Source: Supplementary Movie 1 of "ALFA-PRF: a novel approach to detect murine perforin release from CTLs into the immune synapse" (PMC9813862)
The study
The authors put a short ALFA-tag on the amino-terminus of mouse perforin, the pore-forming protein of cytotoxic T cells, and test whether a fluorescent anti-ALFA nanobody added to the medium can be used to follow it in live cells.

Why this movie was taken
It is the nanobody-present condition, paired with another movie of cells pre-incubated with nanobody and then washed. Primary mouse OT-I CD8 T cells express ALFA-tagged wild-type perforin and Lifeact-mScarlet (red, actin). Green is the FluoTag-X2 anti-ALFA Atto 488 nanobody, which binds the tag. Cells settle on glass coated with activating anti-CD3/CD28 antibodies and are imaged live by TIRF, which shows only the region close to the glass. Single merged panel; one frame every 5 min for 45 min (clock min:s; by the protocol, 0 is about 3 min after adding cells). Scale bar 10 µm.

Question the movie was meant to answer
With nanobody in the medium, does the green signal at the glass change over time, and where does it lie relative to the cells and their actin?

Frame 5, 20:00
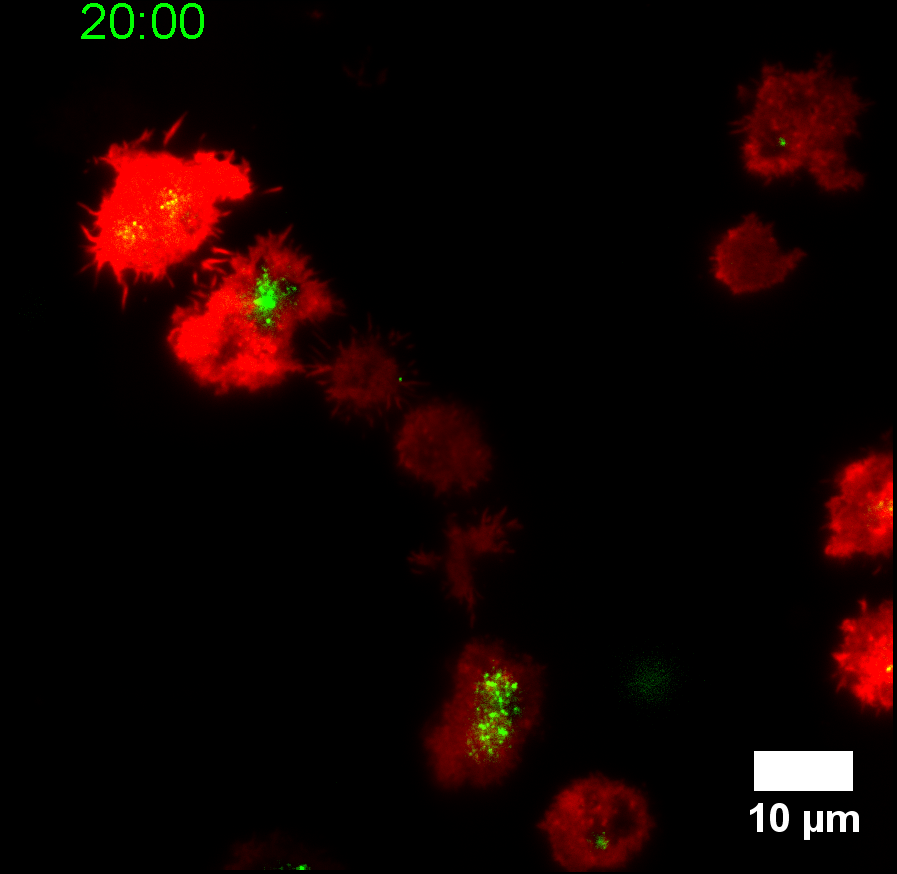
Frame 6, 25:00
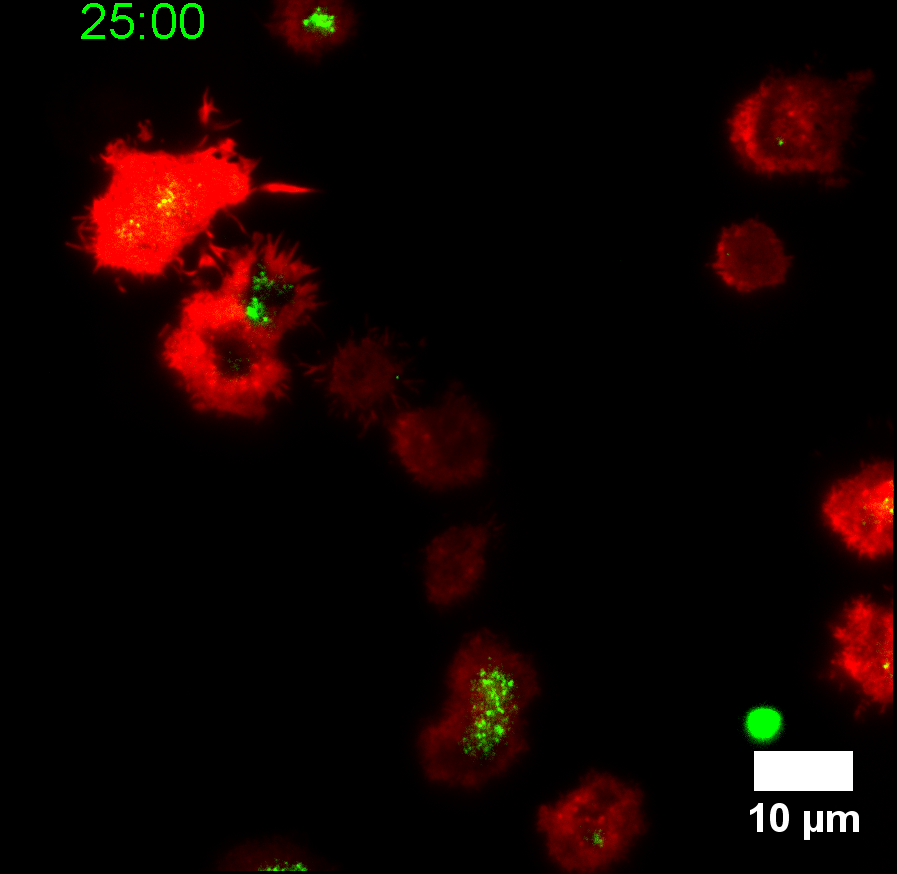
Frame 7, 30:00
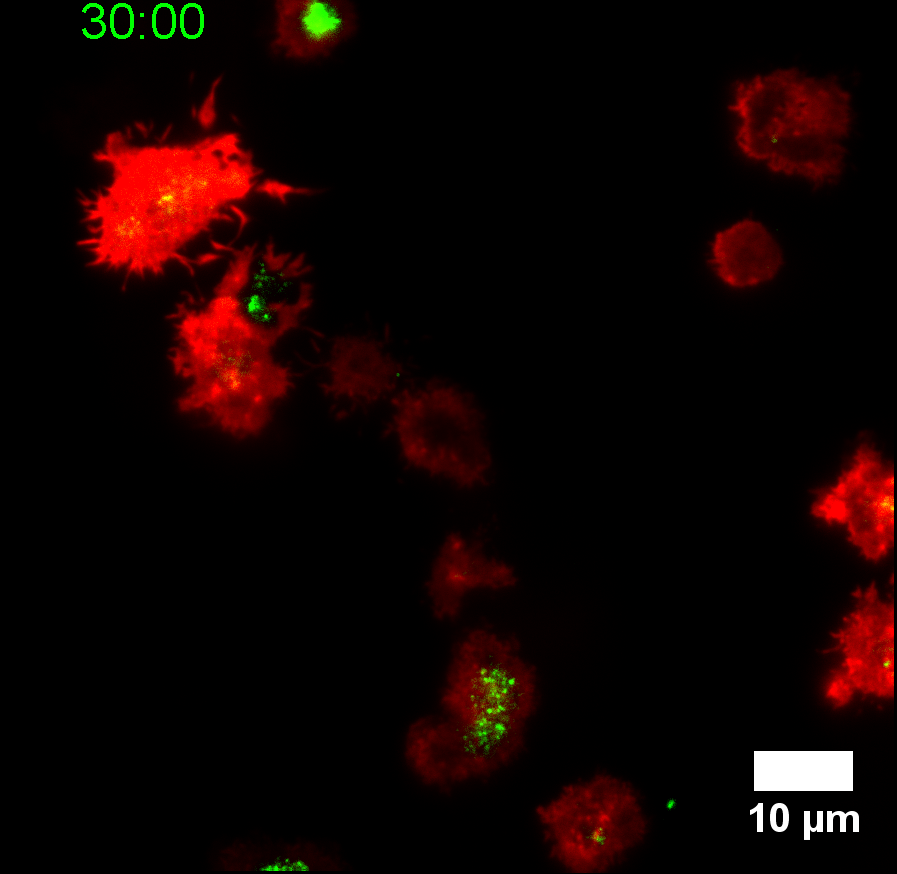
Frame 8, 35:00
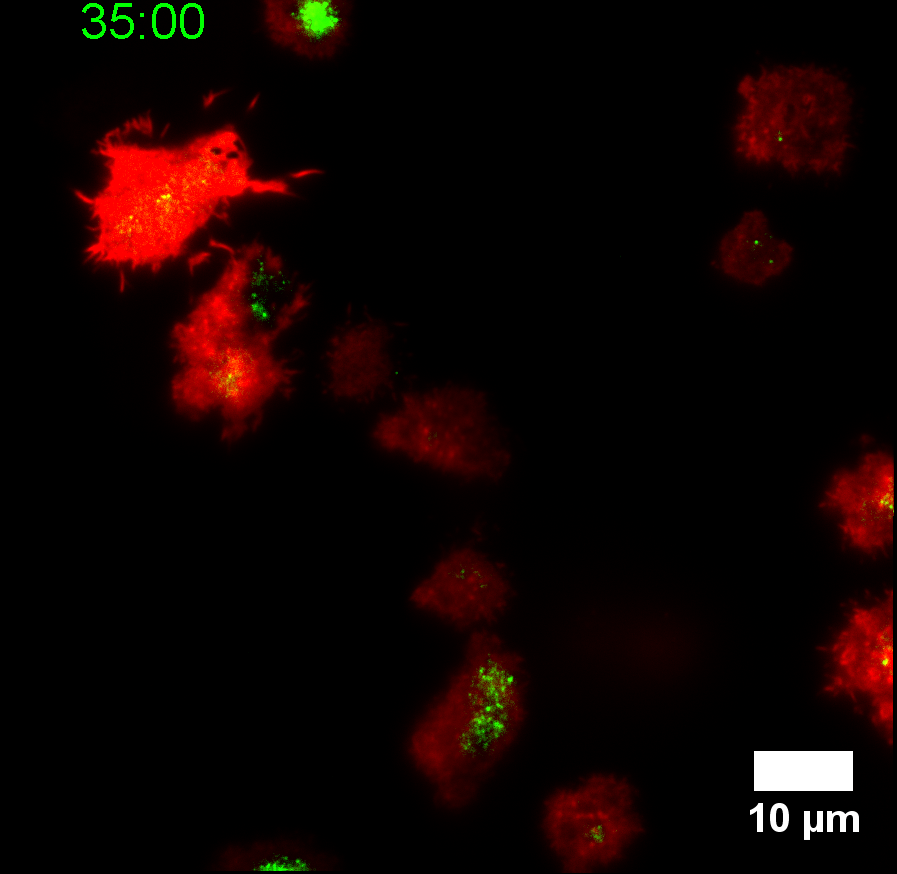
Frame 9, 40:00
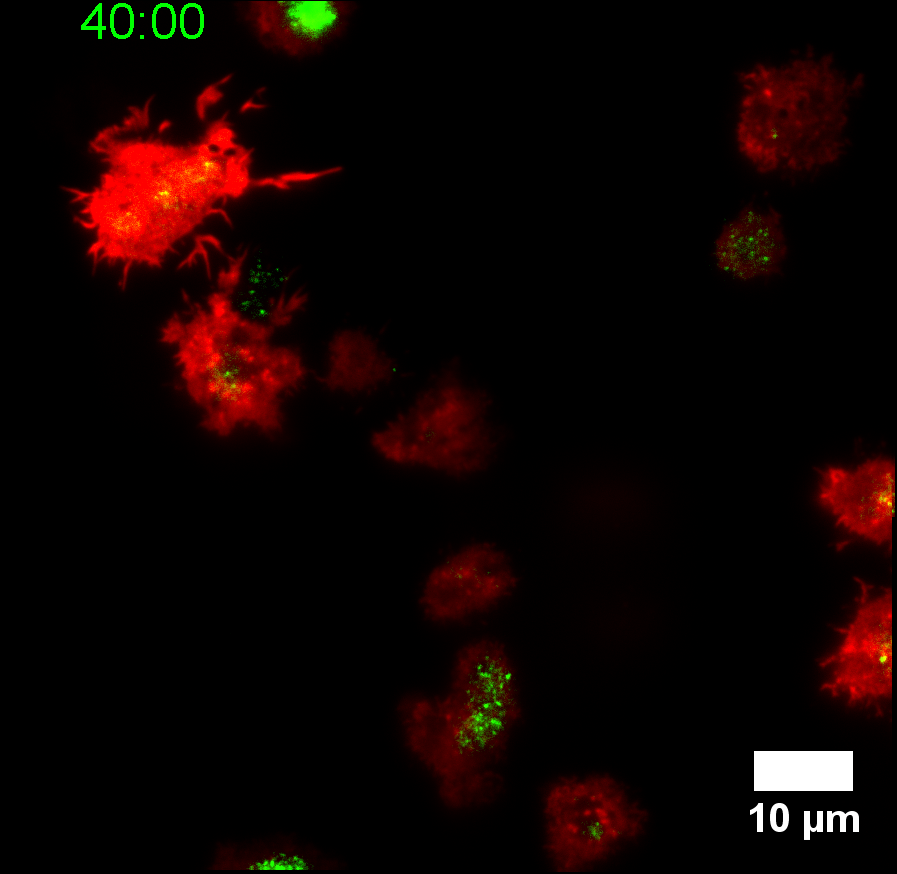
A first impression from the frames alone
One cell seems to build a second actin ring and secretion site beside its first. Seen: the ringed contact spreads to one side at 20:00. At 25:00 a new round clearing opens in the brighter lobe while the old deposit stays in the dimmer lobe. By 40:00 one contact remains, over the newer site. The brighter side was already on this flank at 05:00-10:00, which fits one unevenly bright cell. Inference: a sequential second synapse and release site on continuous activating glass, with no discrete new target to steer it. That resembles serial killing driven from within the cell. A second overlapping cell is the main alternative.

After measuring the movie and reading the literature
Killer T cell opens a second release site
In one case, what is probably a single killer T cell on glass that activates it everywhere shifts sideways, opens a new hole in its actin about 8 µm from its first perforin deposit, and perforin signal then appears there while the old deposit stays behind on the glass.

The missing tests come first: nothing in these files marks nuclei, membranes, centrosomes or granules, so whether this is one cell or two cannot be settled, and the full sequence was seen in one contact only.

What is there. The contact next to the brightest cell carries a growing perforin deposit (site A) until 15 min. It spreads down-left, and at 25 min a new round clearing opens in the brighter lobe 7.8 µm from A. Green at this site B is low through 20 min, then 5.8, 25, 61, 55, 77 from 25 to 45 min. Actin refills the clearing by 30 to 35 min, so the clearing is a single-frame event and later green lies over bright actin. Meanwhile the first lobe withdraws, leaving A's fading spots on the glass. Green at B is 8 to 33 times that on equally bright actin in the same contact, and empty-vector cells have none. The first reader saw correctly.

One cell or two. For one: area is 148 µm2 at first, 195 at most and 139 at the end, and strands join the old and new sites. Against: the lobes differ sharply in brightness, the second ring is cell-sized, and total red falls 21% from 25 to 30 min while a reference cell does not change. Single contacts also vary widely in area. I put one cell at 65%.

Repeats. In Movie 7 one cell opens a clearing beside its old deposit at 15 min with no green, and green appears there from 20 min. But that zone is only 4 µm away, its signal is unsteady and the old site persists. So the full sequence repeats in 0 of 5 movies and a partial one in 1. Movie 3 shows shifting clearings in one contact. Controls 2 and 6 show changing clearings without release, so shifting clearings need no perforin release.

Meaning. Clearing before release is the paper's own sequence and earlier CTL work's. T cells on uniformly coated glass are known to alternate between stationary and moving contacts, and NK cells moved between surfaces secrete repeatedly. Together these predict that a relocating CTL could release again. 'Serial killing driven from within' goes too far: no target is present, and no cause was tested.

Source paper. Supplementary Figure 4i shows this cell at 5, 15, 30 and 45 min but not the telling frames; I found no mention of second sites.

Verdict: a real sequence, probably one cell, n = 1; a new case of known behaviour.

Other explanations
(a) Two overlapping cells, a dim one at A that retracts and a bright one that spreads at B: about 32%. For: brightness step, full-size second ring, drop in area and red at 25 to 30 min, crowded chain of cells, coarse bright deposit at A against fine faint one at B. Against: only a 1.3-fold area rise, no second cell seen arriving or leaving, strands linking the sites. (b) Old deposit carried or spread to B: about 8%. For: A loses green as B gains. Against: A spots stay in place, B starts as fine new puncta in the clearing, and A's loss begins before B rises. (c) Nanobody or labelled vesicles inside the cell just above the glass: about 10%. For: at 35 and 45 min the green sits over a bright actin patch, not a clearing. Against: empty-vector cells with nanobody show none, though this does not exclude uptake of tagged perforin with nanobody. (d) Bleed-through, drift or display: excluded as the source of B. Rivals a to c are not mutually exclusive.

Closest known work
Nearest opened: PMC5775504 (passages). T cells on glass uniformly coated with anti-CD3 and ICAM1 alternate between stationary synapse and moving kinapse; murine naive and memory CD8 cells spend more time moving. Same: relocation on continuous stimulus with no discrete target. Differs: resting cells, migration tracks, no perforin in the passages read. It cites Sims et al. 2007 on relocation of the synapse (not opened). PMC6122987 (opened, passages): NK cells put on activating surfaces for three successive hours secrete captured perforin again each time. Same: repeated release by one cell without target cells. Differs: NK, transferred by hand, fixed readout. PMC4448150 (opened, passages): CTL actin depletion precedes centrosome and granule delivery; one target in the passages read. PMC9184626 (opened by search words only, no match; abstract): integrin force sets the place of release within a synapse. PMC4546685 (abstract only): TIRF of granule fusions in human CTLs. Left as new: two deposits in live sequence under one shifting contact, in one example.

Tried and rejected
Integrated red as a one-or-two-cell test: inconclusive from saturation and bleaching, and its 21% drop at 25 to 30 min leans to two cells. Contact area: supports one cell weakly, since single contacts vary widely. Phase correlation of deposits at 20 to 25 min: failed. Automatic hole counting in Movie 3 (two or more in 193 of 225 frames): also picks up edge notches, so not used as a rate. Movie 7 two-lobed contact near (240,310): green only in the side lobe, which may be a second cell, not counted. Movie 4 cells with two green patches: crowded, possible only. Faster fading of A (to about 9% of peak by 45 min) than of the still-covered lower deposit (to about 50%): cause cannot be told.

